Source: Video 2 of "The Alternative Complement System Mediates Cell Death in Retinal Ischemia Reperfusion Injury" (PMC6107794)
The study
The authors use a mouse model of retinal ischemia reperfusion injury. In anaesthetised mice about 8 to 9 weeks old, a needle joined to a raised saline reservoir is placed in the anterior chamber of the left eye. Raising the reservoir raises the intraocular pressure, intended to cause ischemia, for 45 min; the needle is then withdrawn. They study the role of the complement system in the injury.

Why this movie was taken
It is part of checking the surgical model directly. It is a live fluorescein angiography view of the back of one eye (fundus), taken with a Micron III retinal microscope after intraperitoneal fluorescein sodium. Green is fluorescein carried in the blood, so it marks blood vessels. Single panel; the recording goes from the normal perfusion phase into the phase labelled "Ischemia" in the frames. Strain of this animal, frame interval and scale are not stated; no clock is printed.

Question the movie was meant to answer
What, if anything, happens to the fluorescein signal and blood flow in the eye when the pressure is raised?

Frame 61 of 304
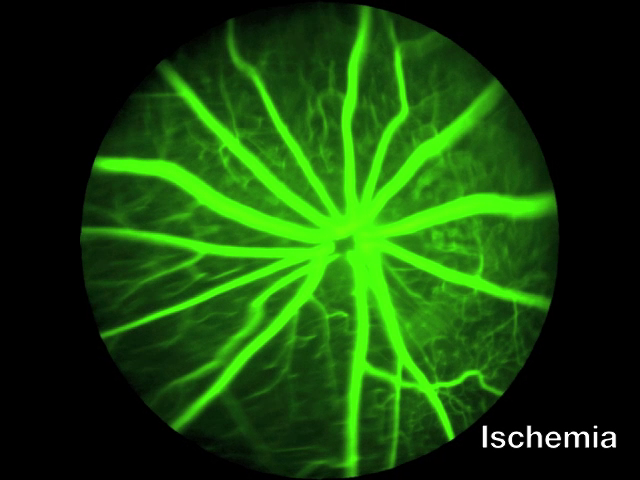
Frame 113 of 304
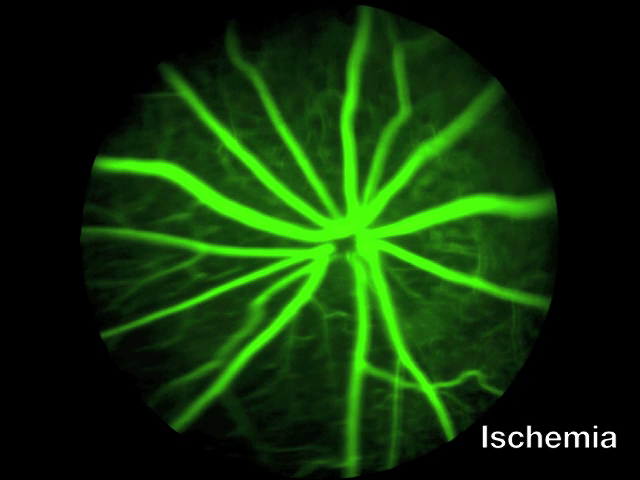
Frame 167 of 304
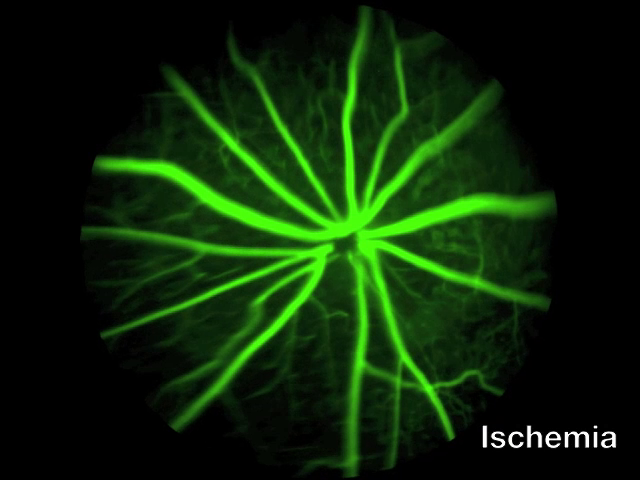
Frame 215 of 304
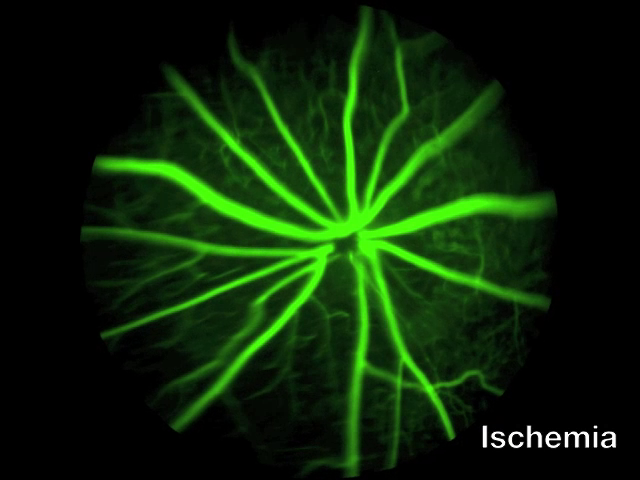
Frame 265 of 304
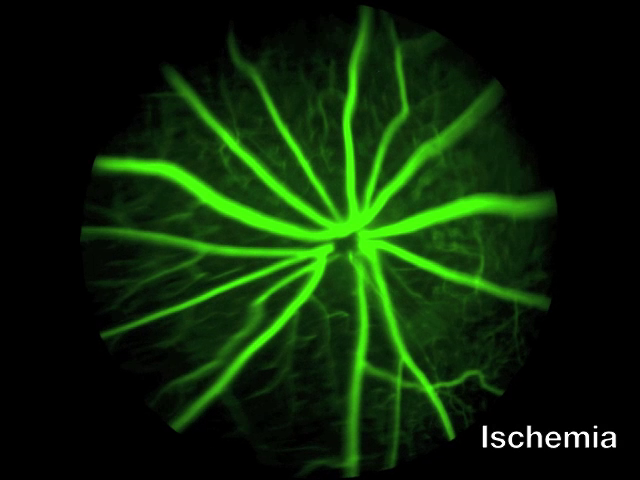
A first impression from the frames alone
The eye loses over half its fluorescein signal almost evenly across vessels and background, then holds a plateau. Frames: after the label appears, the unsaturated vessels and the glow between them dim by similar proportions (notes: about 58% of baseline at frame 113, about 40% from frame 158) and stay there. Knowledge: raised eye pressure should affect veins, capillaries, arterioles and choroid differently. Inference: an even fall followed by a plateau is better explained by a lasting change in excitation or light collection, such as a shifted eye or altered cornea, than by selective loss of blood. An equal loss of dye from all layers is not excluded. This matters because the dimming could be mistaken for direct proof of ischemia.

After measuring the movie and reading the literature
Dye signal dims almost evenly as pressure rises
In one recording of one mouse eye, raising the pressure dims the measurable dye signal at vessel edges, in capillaries and between vessels by similar amounts to a lasting lower level, and the recording alone cannot tell a change in imaging light from an equal loss of dye.

No available test settles why this eye dims. Raw unsaturated frames, exposure records, a pressure log and simultaneous reflectance are missing, and the nearest substitute, colour Video 1, shows no comparable loss of light: green and blue rise 4-7% in 6 of 6 sectors, red stays at 0.95-1.02.

What is seen is one eye in one onset angiogram. Unsaturated signal begins to fall near frame 55 and holds at 0.41-0.43 of baseline from frame 165. All 6 sectors pass half-fall between frames 85 and 91. One gain plus an offset describes the field with r2 0.96. At matched levels, 13 of 13 trunks keep 0.93-1.11 of their width. Trunk-flank ratios vary by 4.8%, against 14.3% in Video 4, where trunks refill at different times. The measure therefore can detect trunk-specific change, and finds little here.

'Evenly' needs narrowing. Raw ratios are 0.381 for background, 0.437 for capillaries and 0.465 for flanks; they converge only if about 31-37 grey levels of clipped black are assumed. A fit to background alone gives 52 levels and puts three of 13 trunks 11-14% too low, two more about 9% low. The pedestal is thus inferred, and modest selective loss, in either direction, is not excluded. Trunk cores are saturated at baseline; none of 17,207 such pixels dropped below the uniform floor, which is only a bound.

On cause, changed excitation, exposure or coupling leads narrowly at 45%. Nearly equal dye loss stands at 35%: the background is still dim when Video 4 opens and climbs gradually after the fast trunks refill, as returning blood would. Haze or defocus is unlikely because fine contrast and scale are kept.

The paper uses this movie for slowed flow and lacking choroidal filling. Figure 1B shows a dim still without a time course, and Supplementary Image 1 shows pressure only. Ischemia itself is not in doubt from this: Video 1 shows the disc whitening and vessels emptying. The nearest opened work is a rat pressure study that names defocus as a confound; monkey OCT angiography found layer-selective loss. What remains new is a caution measured in one eye: gradual dimming in this movie is weak evidence for any particular vessel layer. The reader's fall and plateau stand; its optical cause is untested.

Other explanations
1. Nearly equal real loss of dye from retina and choroid, possibly by flattening without narrowing: about 35%. For: reversal after release, no light loss in 6 of 6 Video 1 sectors. Against: needs similar loss in different vessel types. Scattered vessel light in the background could make them look alike; not tested.

2. Selective background/choroidal or trunk loss: about 12%. For: raw ratios 0.381 v 0.437 v 0.465; differences remain at pedestals below 25; three trunks 11-14% below a background-only prediction. Against: the order of classes depends on pedestal (raw: background loses most; background-only fit: trunks lose more), so no direction is established.

3. Bleaching, haze or defocus: about 8% together. Bleaching fits the flat plateau poorly. Haze and defocus fit poorly with retained fine contrast and a scale change of about 0.3%.

Vignetting from eye shift is part of the leading explanation; a smooth quadratic field accounts for only 29% of gain-map variance.

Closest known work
Nearest: PMC5839563 (opened by passages): rat IOP elevation with OCT/OCTA; says eye defocus reduced the OCT signal and could add to apparent vessel loss. Same confound of optics with perfusion; differs in species, modality and IOP method.
PMC7536233 (opened by passages): two monkeys, about 98 mmHg, OCT angiography; selective loss in capillary layers and choriocapillaris, signal strength used to argue against media effects. Same pressure question; differs by showing selective loss.
PMC12710776 (opened by passages): fluorescein angiography needs fixed exposure and gain. Same caution, no pressure test.
PMC6107794 (source, opened): same movie.
Left as new: only the measurement that this onset angiogram is close to common-mode, in one eye; cause open. Seven searches, so absence from print is weakly tested.

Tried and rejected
My first draft put an instrumental cause at 60% and called the observation fully confirmed; lowered after the held-out test and the sector test of Video 1.

Measurements against my reading: background-only fit gives pedestal 52, not 31, and misses 5 of 13 trunks by 9-14%; class equality fails at pedestals of 0-20; offset-free slopes agree until frame 143 within about 13% (0.54-0.62 in frames 112-126) but at plateau read 0.50 (capillary-background), 0.52 (flank-background) and 0.61 (within background); pedestal not constant; smooth regional residuals; Video 1 brightness kept; Video 4 gradual recovery.

Dropped: red channel as unsaturated proxy (compressed). First script crashed on an empty bin, rerun. Noise-based gain test not attempted because of compression. Artery/vein names are my inference from refill order, so trunks are now given by angle.

